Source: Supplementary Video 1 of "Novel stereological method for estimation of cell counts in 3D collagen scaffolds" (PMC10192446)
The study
The authors seed normal human dermal fibroblasts (passages 2-5) into 3D gels of rat tail collagen type I (3 mg/ml, 0.5 ml per well). They compare ways of estimating how many cells a gel holds: optical sectioning under a fluorescence microscope, total DNA measurement, and a counting chamber.

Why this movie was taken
It accompanies the method as a view of cells inside an intact scaffold. Cells are stained with Calcein-AM (1 µg/ml; green), a marker of cell viability; the collagen is not labelled. It is a single panel with no printed clock, depth label or scale bar. The file has 81 frames. The paper does not say what separates them; they are probably successive focal planes through the gel rather than time points, since the cells in view differ between the first and last frames. For the counting method, planes were 0.02 mm apart with a 10x objective, but it is not stated that this applies here. Seeding density and culture time are not given.

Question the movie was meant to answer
How are the Calcein-stained cells arranged within the collagen scaffold?

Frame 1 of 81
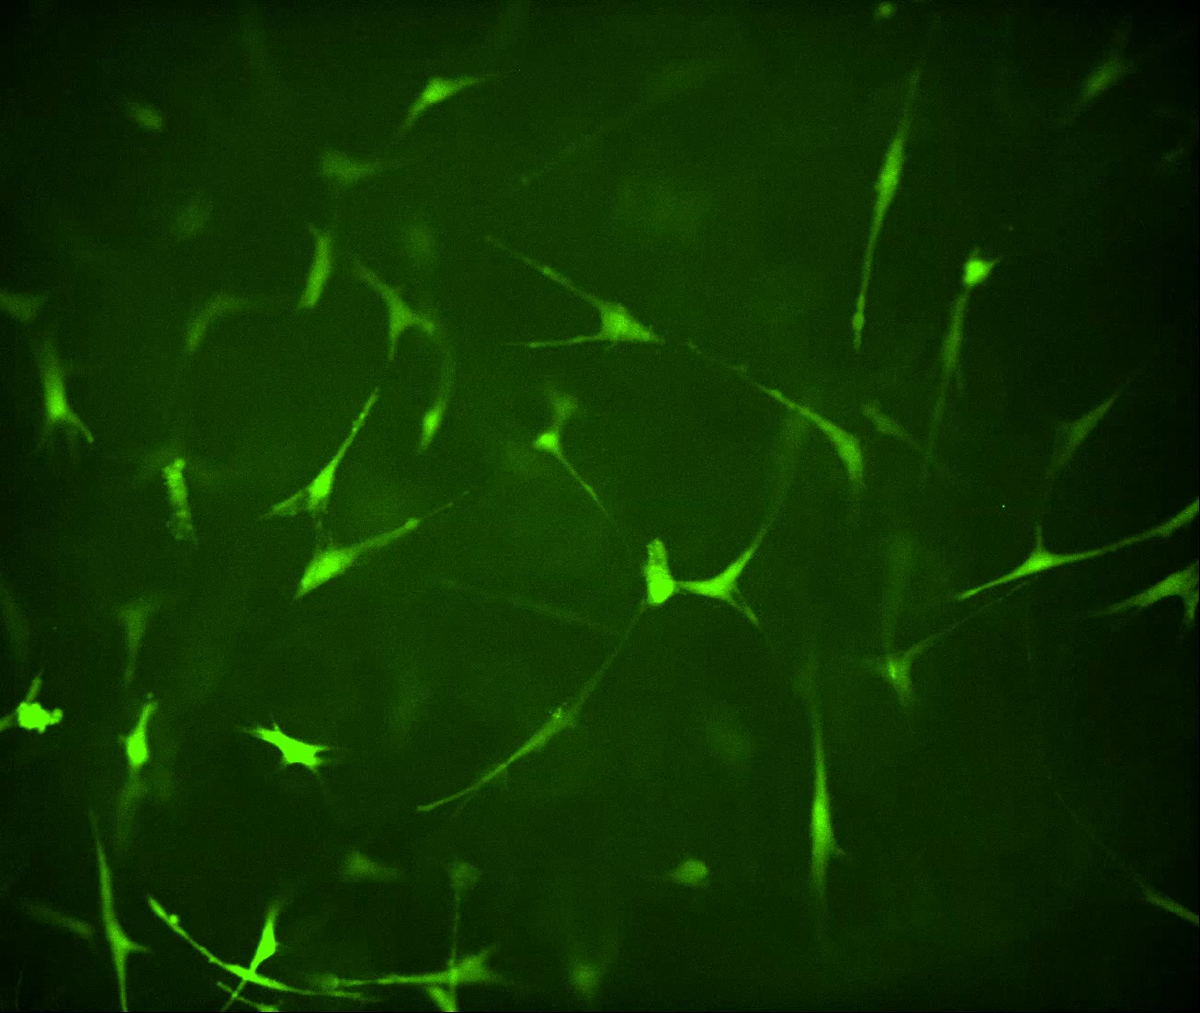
Human dermal fibroblasts are living suspended in a collagen I gel, a simplified version of the dermis they normally build and maintain. In such gels, fibroblasts typically grip fibrils through integrins such as α2β1, push out processes along them and pull on them with actomyosin, so cell shape reflects how far a cell has engaged its matrix. Calcein-AM reports viability because intracellular esterases convert it to a fluorescent product that only an intact membrane retains; dead cells and the collagen itself stay dark, so the empty-looking space between cells is probably mostly gel. The movie probably steps through depth, asking how the living cells are distributed through the scaffold.

In this plane most cells have already spread: many are spindles with two long, tapering processes, others are three-armed or stellate, which implies they have had time to attach and extend. They lie apart and point in many directions, with no obvious shared alignment. Blurred bodies and processes that fade along their length belong to cells above or below focus, showing that the population occupies a volume. A few compact, rough-surfaced cells may be poorly spread, stressed or seen end-on. Some processes appear to meet near the centre, but overlap in depth could mimic contact.

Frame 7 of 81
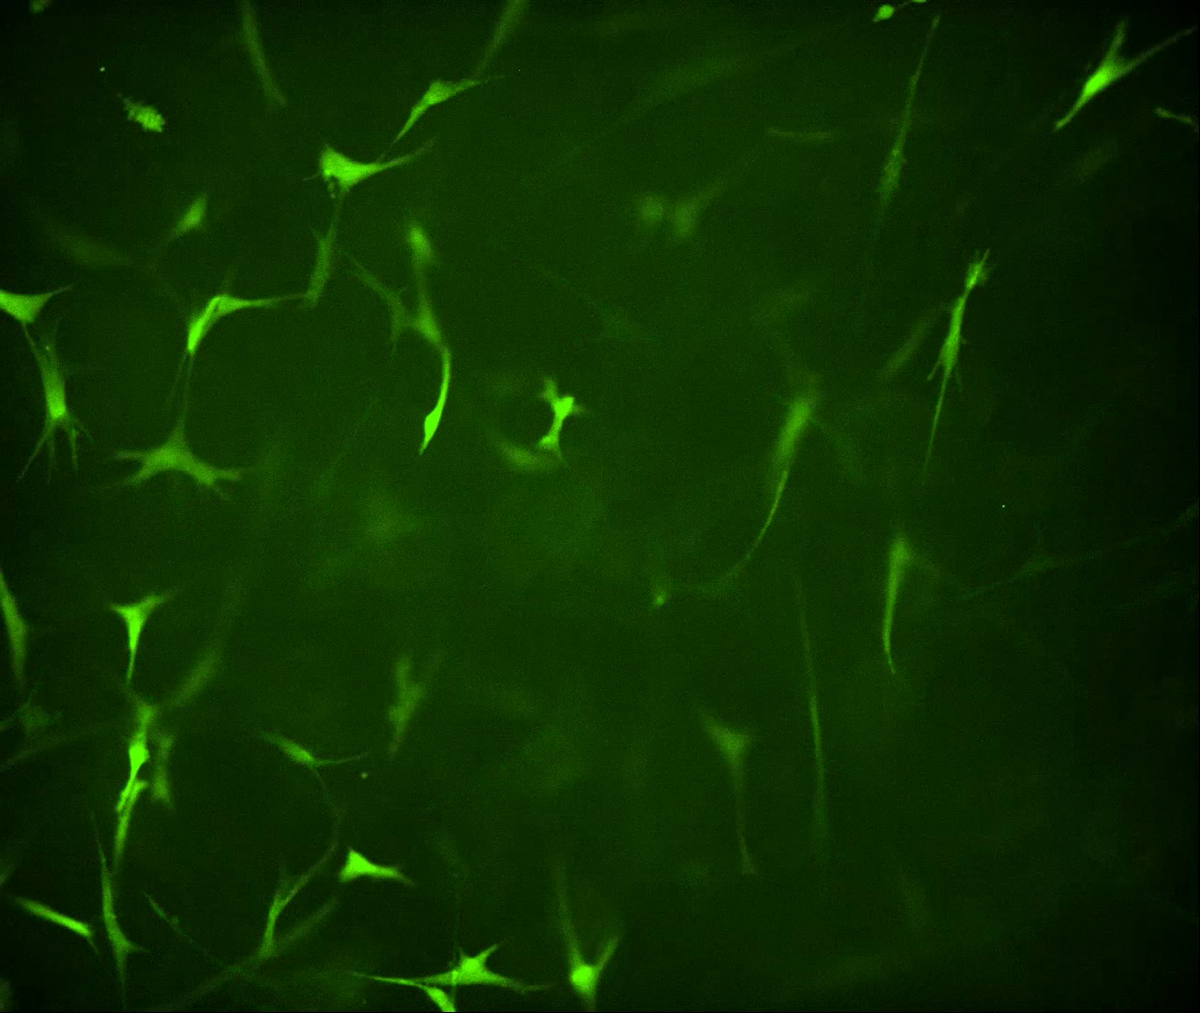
The fibroblasts occupy different levels of the gel, each anchored in its own patch of collagen. Around the left of the field, two spread cells fade while a many-armed cell and a bent one sharpen in place from existing blurs. None crawls or grows into view, which supports a series through depth; fading here therefore does not mean calcein loss or death.

Single cells also appear to span several levels. The central three-armed cell dims, but its rising arm stays visible and leads toward a body now coming into focus, so this is either one oblique cell or two meeting. One compact, rough structure I noted as possibly poorly spread lies against the emerging many-armed cell, and may be one of its processes cut obliquely.

Tips of the bent cell now approach two neighbours. Dermal fibroblasts elsewhere form networks through cadherins and connexin 43, but contact is not resolved here. Sharp cells are sparser centrally, so local density varies between levels.

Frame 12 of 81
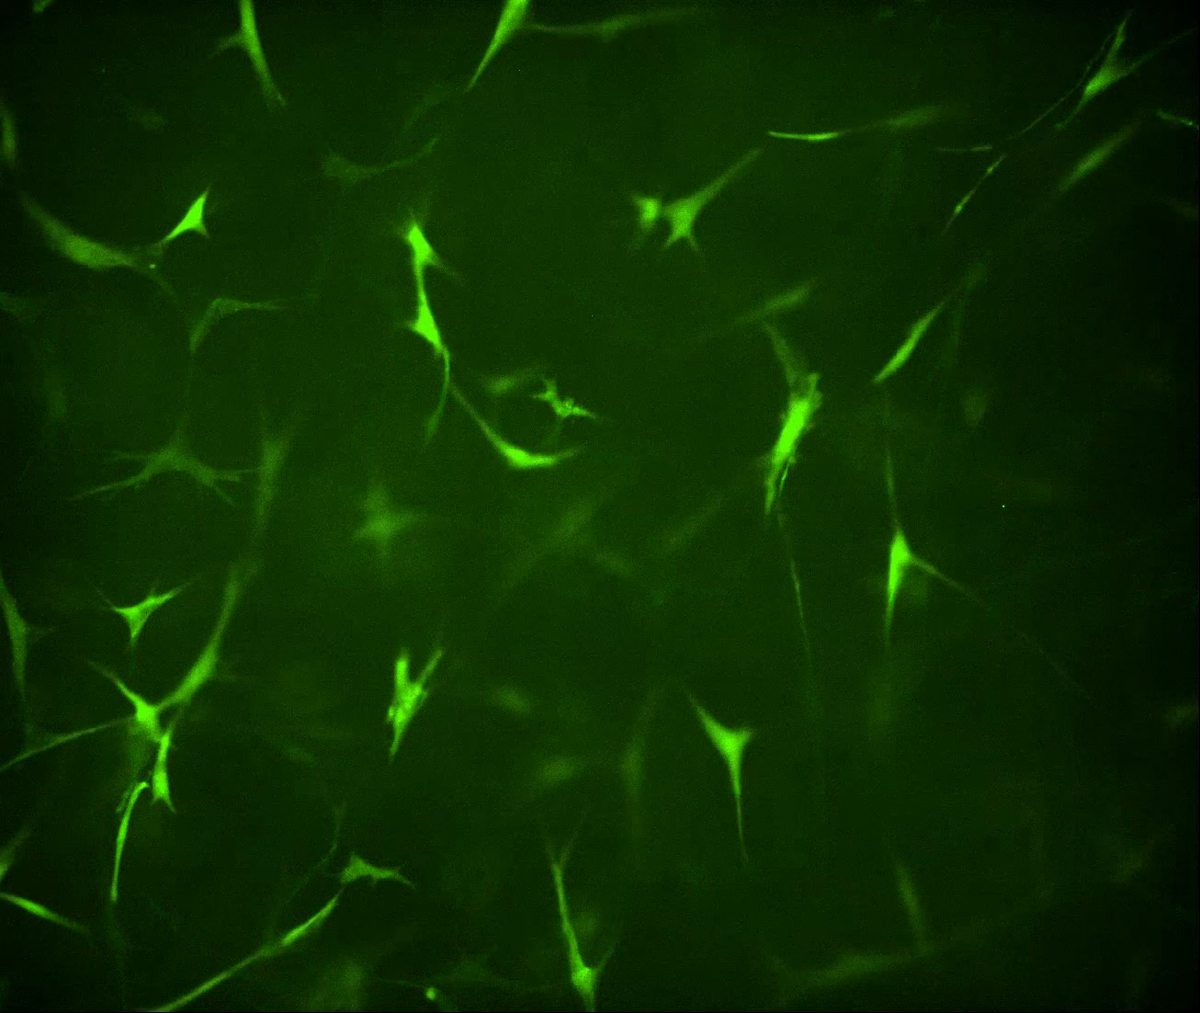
The fibroblasts fill the scaffold in staggered layers, so a gap at one level is occupied at the next. Centrally, where sharp cells were sparse, a curved cell, a pair of branched cells and several spindles sharpen from blurs already in place, while the cells on the left dim where they lie. This again fits depth rather than migration or loss of viability.

Individual cells also run obliquely. The central cell's curved arm fades as a ragged, pronged body sharpens at its upper end, favouring one tilted cell, though two touching cells remain possible. The many-armed cell's body dims while its fine tips stay visible, so its processes probably probe collagen at several levels, giving it grip in three dimensions.

The strand between that cell and the bent one persists through much of this interval, making close apposition more likely, but not showing a junction. The compact, rough cell at upper left fades without revealing long arms, consistent with poor spreading.

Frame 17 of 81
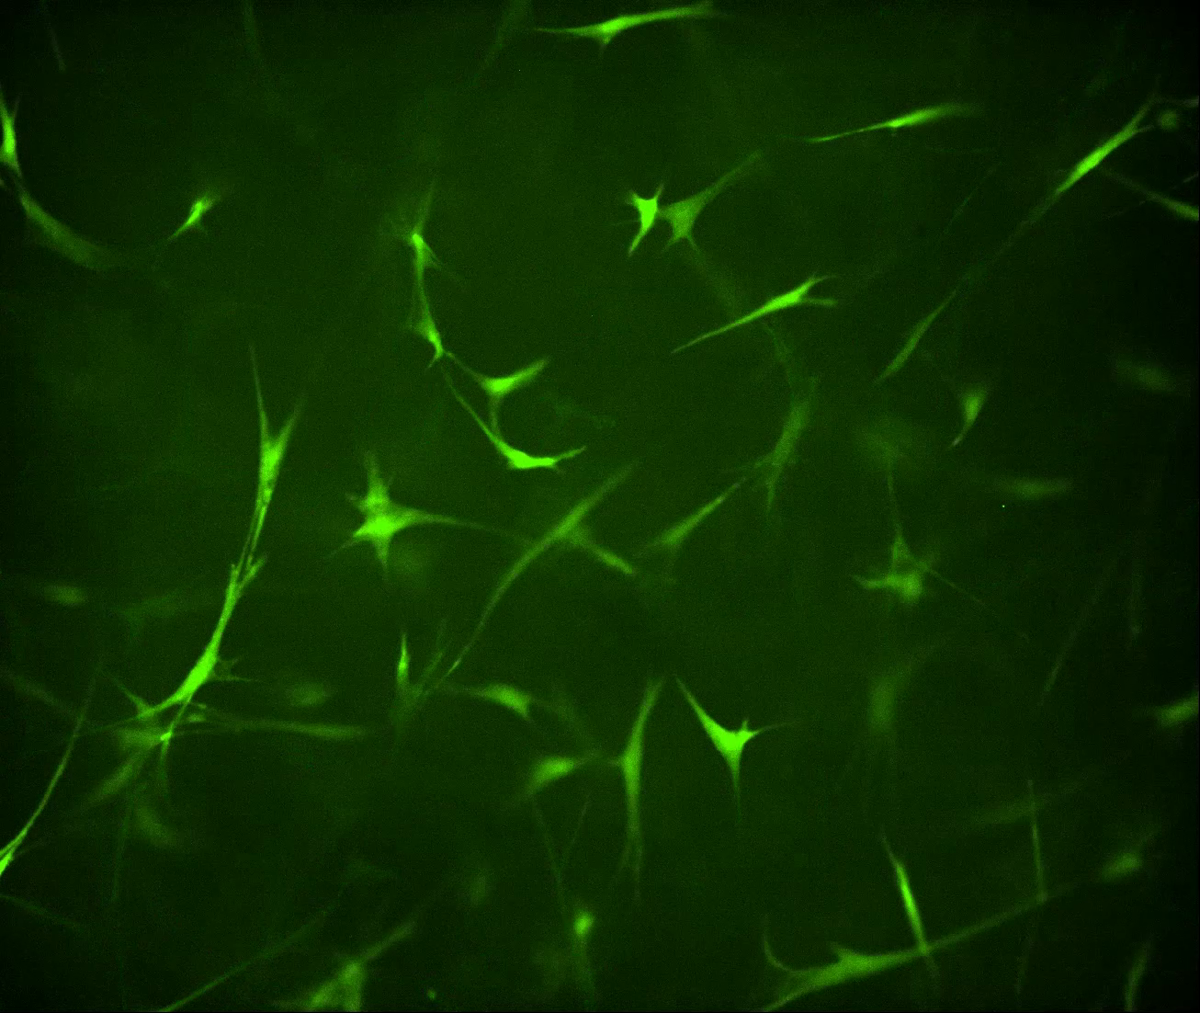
The fibroblasts are linking up, at least in appearance, into short chains and bridges between levels of the gel. On the left, a second spindle sharpens in line with one already bright, and by now its split lower processes run alongside the other's forked upper tip. Such end-to-end alignment probably reflects a shared collagen tract: in other gels, fibroblast traction bundles fibrils between neighbours and cells then extend along them. Elsewhere the cells still point in many directions, so any such order is local.

Near the centre, a stellate cell comes into focus with one long arm directed at a branched neighbour, whose own lower process descends to the right prong of the fading two-pronged cell. That beaded prong may therefore be partly the neighbour's tip, or the two may lie along one path. Close approach is clear; junctions and exchange between cells are not shown.

These cells again sharpen in place rather than travel, so depth remains the best reading. Long-armed, calcein-retaining cells at each level indicate that living fibroblasts have spread throughout the depth sampled so far.

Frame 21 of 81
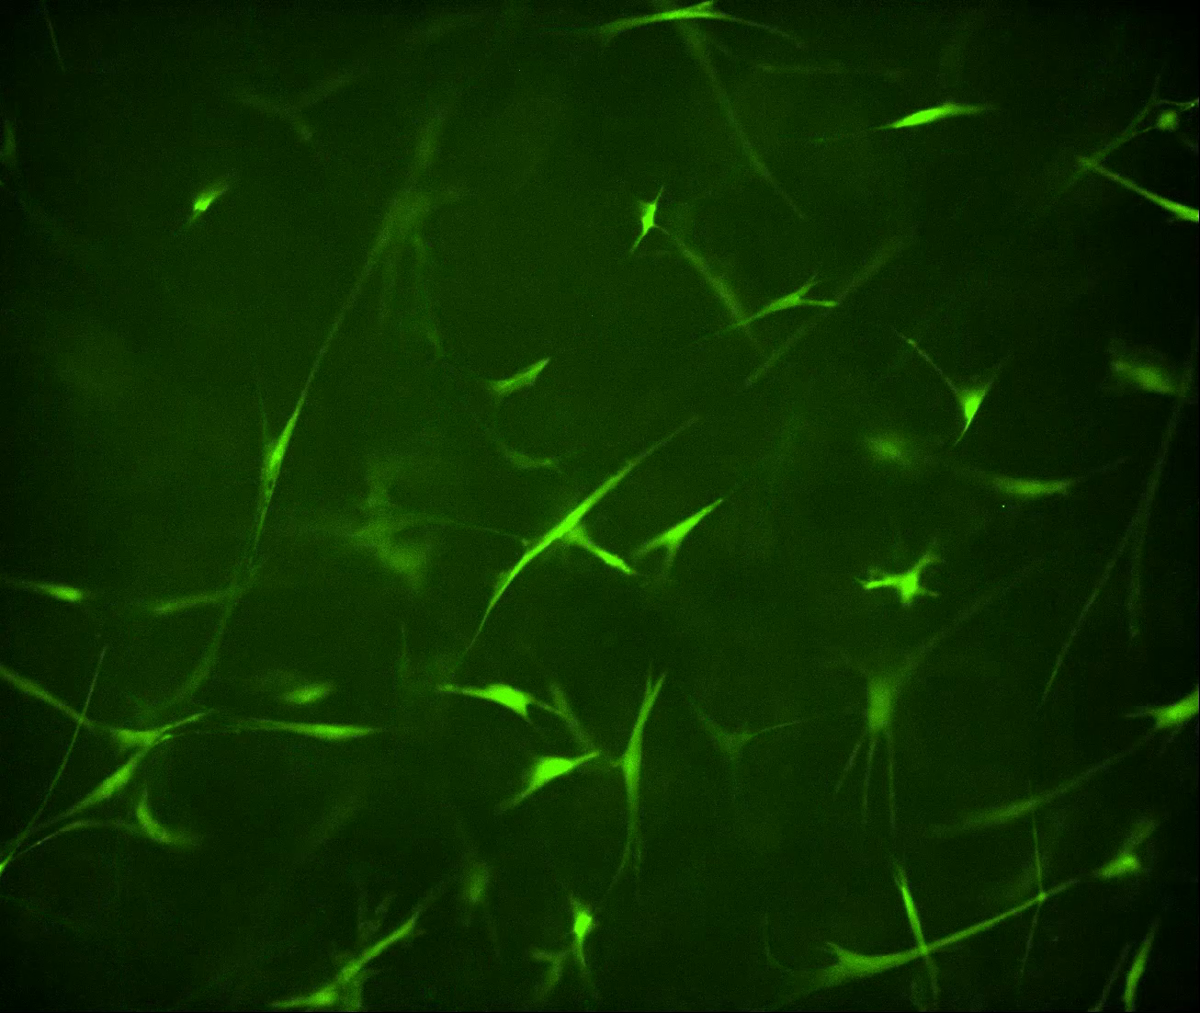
The fibroblasts' arms run at different depths, so each cell holds its collagen in three dimensions. The upper spindle of the left-hand chain shows this: its left arm and the spindle below dim, while its right arm lengthens into focus toward a branched blur emerging above. Small dark spots in its body persist through the interval, probably vacuoles or organelles that exclude calcein.

The case for close apposition near the centre strengthens. The stellate cell's body fades, but its thin arm stays traceable to a small nub on the branched neighbour's edge, which sharpens with that neighbour. They may adhere there, though no junction is resolved. The neighbour's lower process is now continuous toward the beaded prong, so that prong was probably mostly its tip.

At right, a short-armed stellate cell sharpens, and below it a cell with several slender processes emerges, so living cells at these levels differ in shape as well as orientation.

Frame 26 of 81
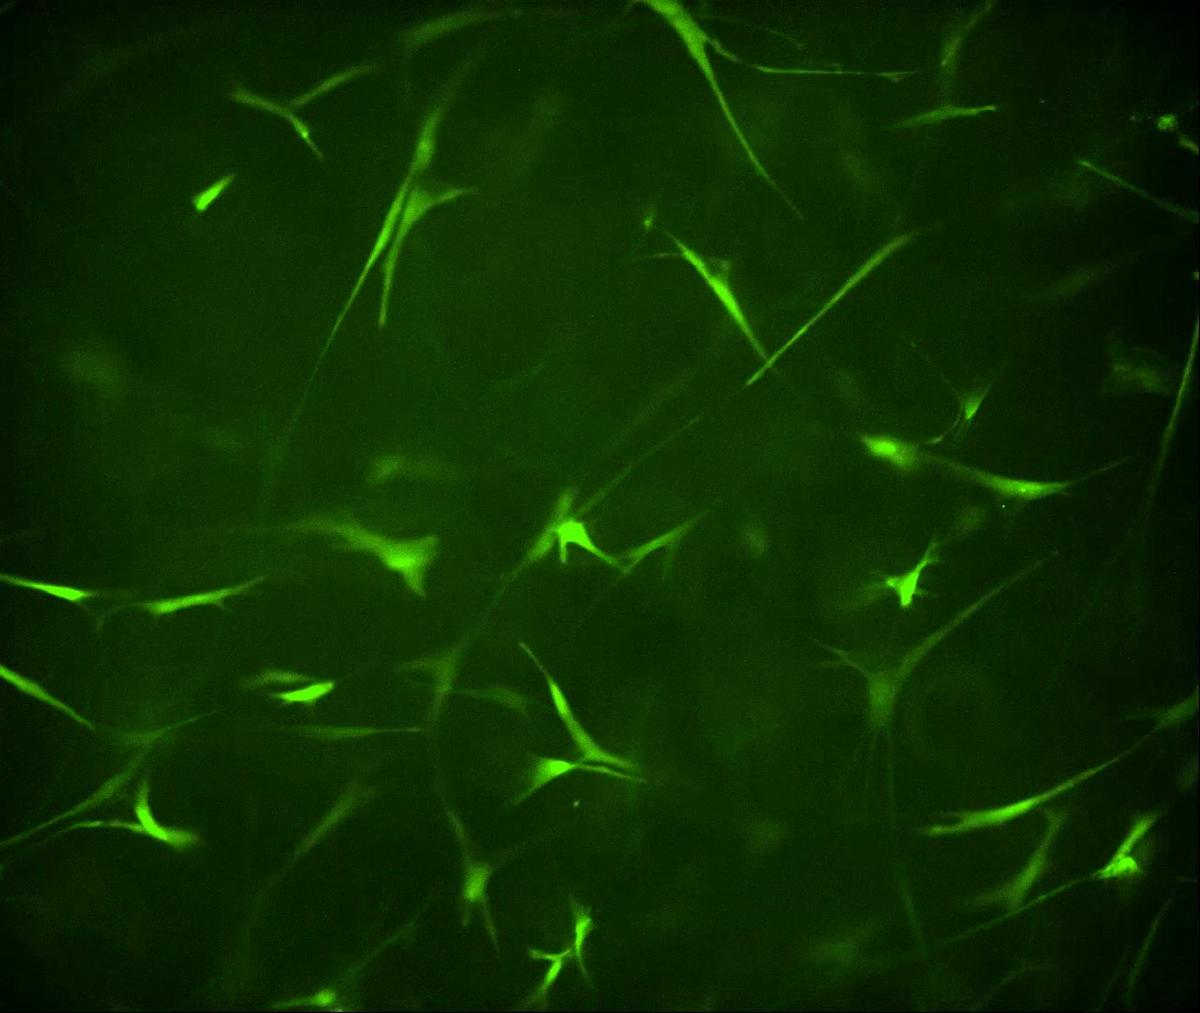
Fibroblasts here pack against one another as separate cells whose arms overlap. The central "branched neighbour" is probably two cells, which corrects my earlier reading: as the long spindle fades from its middle outward, a compact body with short prongs brightens against its midpoint, and the right-hand branch stays continuous with that body. This branch now ends at the lower prong of the next cell, so close approach recurs, though no junction is resolved. The two may grip the same collagen, since fibroblasts elsewhere extend along shared fibrils.

At upper left, the branched blur likewise resolves into a spindle beside a forked cell. The long arm I assigned to the spindle below now runs into this upper spindle, so it is probably mostly that cell's process.

At right, the many-processed cell's lower processes fade while its upper arms sharpen, as expected for one fibroblast anchored obliquely across several levels. Well-spread, calcein-retaining cells continue to appear in place, with no sign of migration.

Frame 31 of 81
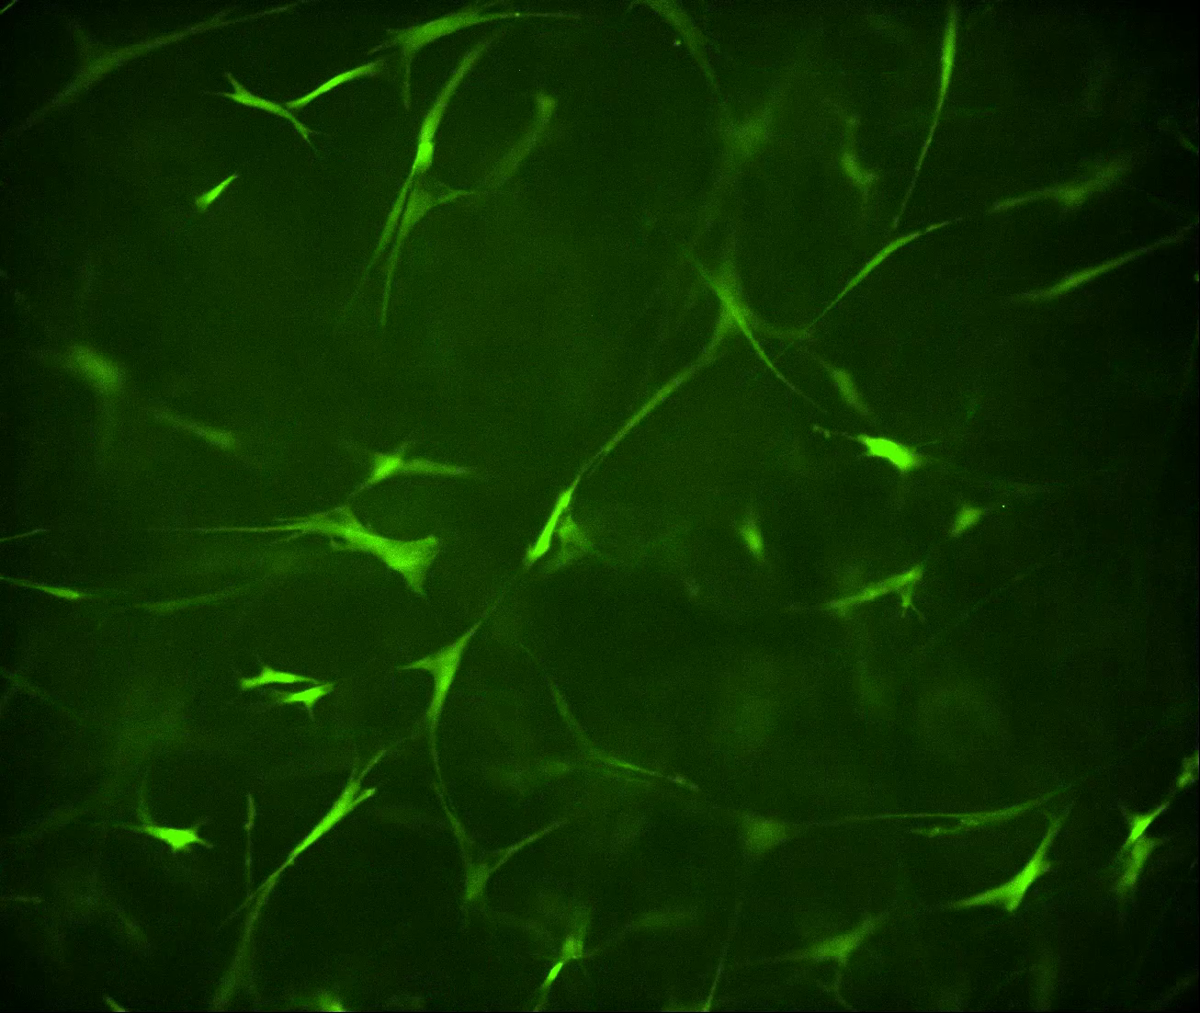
The fibroblasts form a longer string than any seen so far, running obliquely across the middle of the gel. At its upper end, a branched cell sharpens and sends a long process to a slender body at the centre; a fine strand continues to a three-pointed cell, whose lower process reaches another branched cell. Ends meet closely, but no junction is resolved.

The slender body brightens as the compact, pronged cell beside it fades, supporting separate cells there. Its upper process runs beside the fading spindle's arm rather than along it, so it is probably a third cell. Near-parallel cells at successive depths suggest a local collagen tract that guides them, perhaps bundled by their own traction; unlabelled collagen leaves this unproven.

Elsewhere order stays weak. At lower left one short cell stays sharp and a second sharpens beside it, neither with long arms. The small upper-left cell has stayed bright in almost the same place since about frame 8, so it probably extends mainly along the depth axis. All retain calcein, so are alive.

